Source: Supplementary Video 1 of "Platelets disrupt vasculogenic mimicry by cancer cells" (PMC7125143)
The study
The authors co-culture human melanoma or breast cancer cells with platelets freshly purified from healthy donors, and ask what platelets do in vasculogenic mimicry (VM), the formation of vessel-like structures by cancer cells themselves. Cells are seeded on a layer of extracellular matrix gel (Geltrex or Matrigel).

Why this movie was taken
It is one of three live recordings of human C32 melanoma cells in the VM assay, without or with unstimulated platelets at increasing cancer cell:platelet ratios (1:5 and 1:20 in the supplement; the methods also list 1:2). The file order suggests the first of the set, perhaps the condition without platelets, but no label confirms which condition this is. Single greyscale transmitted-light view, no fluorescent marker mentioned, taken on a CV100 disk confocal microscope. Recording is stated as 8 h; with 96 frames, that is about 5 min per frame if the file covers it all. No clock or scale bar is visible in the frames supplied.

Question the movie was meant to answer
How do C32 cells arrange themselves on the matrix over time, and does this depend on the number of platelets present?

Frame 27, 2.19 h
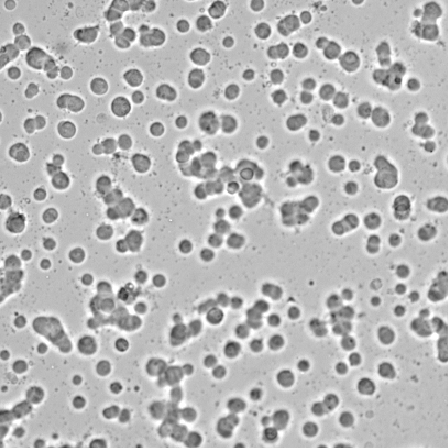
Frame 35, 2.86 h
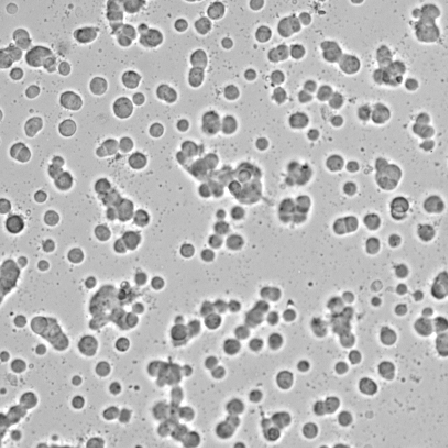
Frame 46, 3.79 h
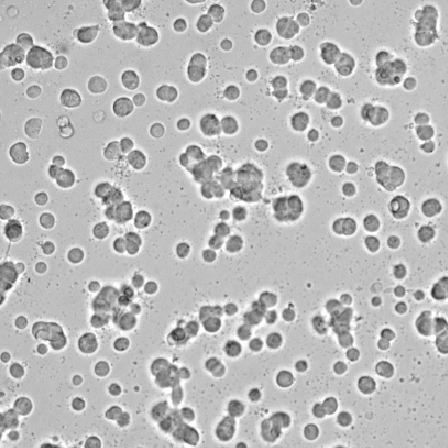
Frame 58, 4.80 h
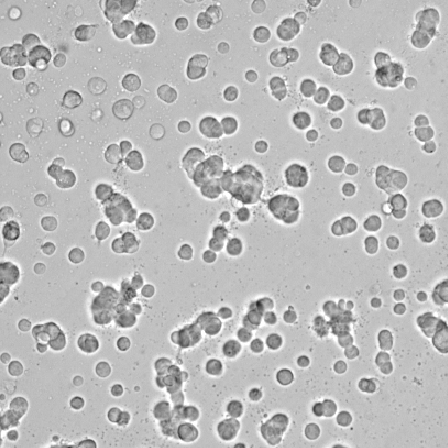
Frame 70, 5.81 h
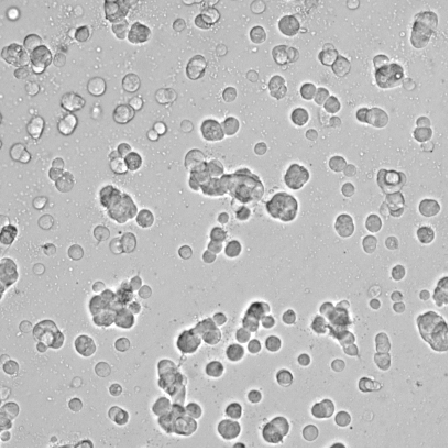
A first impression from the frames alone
A strand arising at a speck clump appears to reel a whole four-cell block into the central aggregate. Seen: a dark speck clump lies in this gap from the start; a short strand stands there by about 1.8 h, reaches the block by about 3.8 h, the block becomes pointed at the attachment (about 4.8-5.2 h), approaches and finally abuts the aggregate. The pointed face followed by relaxation to a round outline is what a load-bearing tether should give. Inference: actomyosin tension acts along a cell process, strained gel, or a contracting platelet-rich bridge. Established: platelet clots contract. A platelet bridge pulling tumour islands together would favour balls over cords, which makes the identity of this strand important.

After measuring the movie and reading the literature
A thin strand may draw melanoma clumps together
In a melanoma culture that probably contains many platelets, one small block of cells joined to a larger clump by a short thread became pointed at the thread and moved to the clump over about five hours, but whether the thread did the pulling was not tested.

Melanoma islands on gel can merge by compaction, by crawling or by being pulled. The first reader saw a four-cell block apparently reeled into a larger aggregate by a strand that began at a speck clump. Nothing in this file can test pulling directly: no cut, no label, no inhibitor, no traction map.

What is seen is one event in one movie. A speck clump lies in the gap from the start; a second speck aligns with it and by frames 24-32 a line reaches the block, earlier than stated. After drift correction the near edge advances about 15 px in frames 22-58 while the aggregate's edge hardly moves. The block's displacement is first of 87 tracked islands in frames 22-46 and first of 68 in frames 34-66, though it was chosen because it moved. One unlinked neighbour moved 5.4 px the same way, another not at all. The face at the strand narrows from about 20 to about 10 px, then rounds.

Several measurements go against simple reeling. The block shrinks by 16% as its cells compact. Its near edge does not speed up when the strand makes contact, pauses for about an hour while still pointed, and moves again when no strand is visible. Of three linked pairs examined, one clearly draws in; a second speck-bearing strand left its gap at 11-20 px to frame 92 and the third was not measured. One pair closed with no strand visible. The strand is a plausible contributor, not a proven cause.

Its identity is also untested. Video 1 is richest in specks and forms no network, so it is probably the high-platelet condition (inference). But in speck-poor Video 2 the same cells send out thin processes joining islands, and Video 3 has a block on a cell-borne link. A C32 process carrying captured platelets is the simplest account, at about 55%; compaction with a passive strand is next. A contracting platelet bridge is not excluded.

The source paper shows platelet-cancer cell aggregates and loss of VM in Fig 1, but no strands or pulling in what I read. Elsewhere the behaviour is known: melanoma aggregates in Matrigel are joined by cell bridges that contract and move the smaller into the larger, as in other tumorigenic lines, and actin-rich protrusions bring cancer clusters together. What is left as new is a single C32 example in a culture that probably holds platelets. CD41 and actin labels with a laser cut would decide it.

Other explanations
(1) Block compaction and island cohesion or crawling, strand passive: about 25%. For: area falls 16%; speed does not change at contact and motion continues without a visible strand; a pair at (251,319)-(274,340) closed 11.6 px with no strand visible, though halos blur that gap. Against: compaction alone would pull the near edge away from the aggregate, and the near face narrowed at the strand.
(2) Contracting platelet-rich bridge: about 12%. For: speck density is highest here and the strand begins as specks. Against: the methods give unstimulated platelets; strands form where specks are few; the second speck-bearing strand (about x180, y342) did not close its gap. Not excluded.
(3) Gel strain line: about 5%. For: an unlinked island above moved 5.4 px the same way. Against: the island to the right did not move, and the strand has dark mobile contents.
(4) Drift or focus artefact: about 3%. Drift is removed; focus change makes edges after about frame 72 weak.

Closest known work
Nearest, PMC5338862 (opened): melanoma cells in 3D Matrigel; a projection or cable of facilitator and probe cells contracts and draws a smaller aggregate into a larger one, starting right after gelation. Same: melanoma, small into large, bridge between. Differs: embedded 3D, no platelets, other lines, longer times. Left as new: only one C32 example in an assay that probably contains platelets, with specks on the strand.
PMC4366230 (opened): same mechanism in tumorigenic lines including MB-435-Br1, with centroid shift toward the larger aggregate.
PMC10483614 (opened): cancer clusters move together by actin-rich protrusions; over days.
PMC11506604 (opened): platelets compress ovarian spheroids, inhibited by eptifibatide; within a spheroid, not between islands.
PMC5668372 (abstract only): platelet filopodia pull fibrin.

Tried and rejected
Drift as the cause: rejected. Test that speed rises when the strand makes contact: came out against the claim. Test that motion stops when the strand is gone: against (weak because of focus). Test that other strands reel: 1 measured, against (masks merge, so only the coarse range is used). Test that closing needs a strand: against, 1 pair closed without a visible one. Pair (165,93)-(156,129) is a doublet appearing, not approach. Strand contrast measure discarded because it responds to halo and to the cell in the gap. First edge script failed and was rerun. Not possible here: cutting, labels, inhibitors, beads.

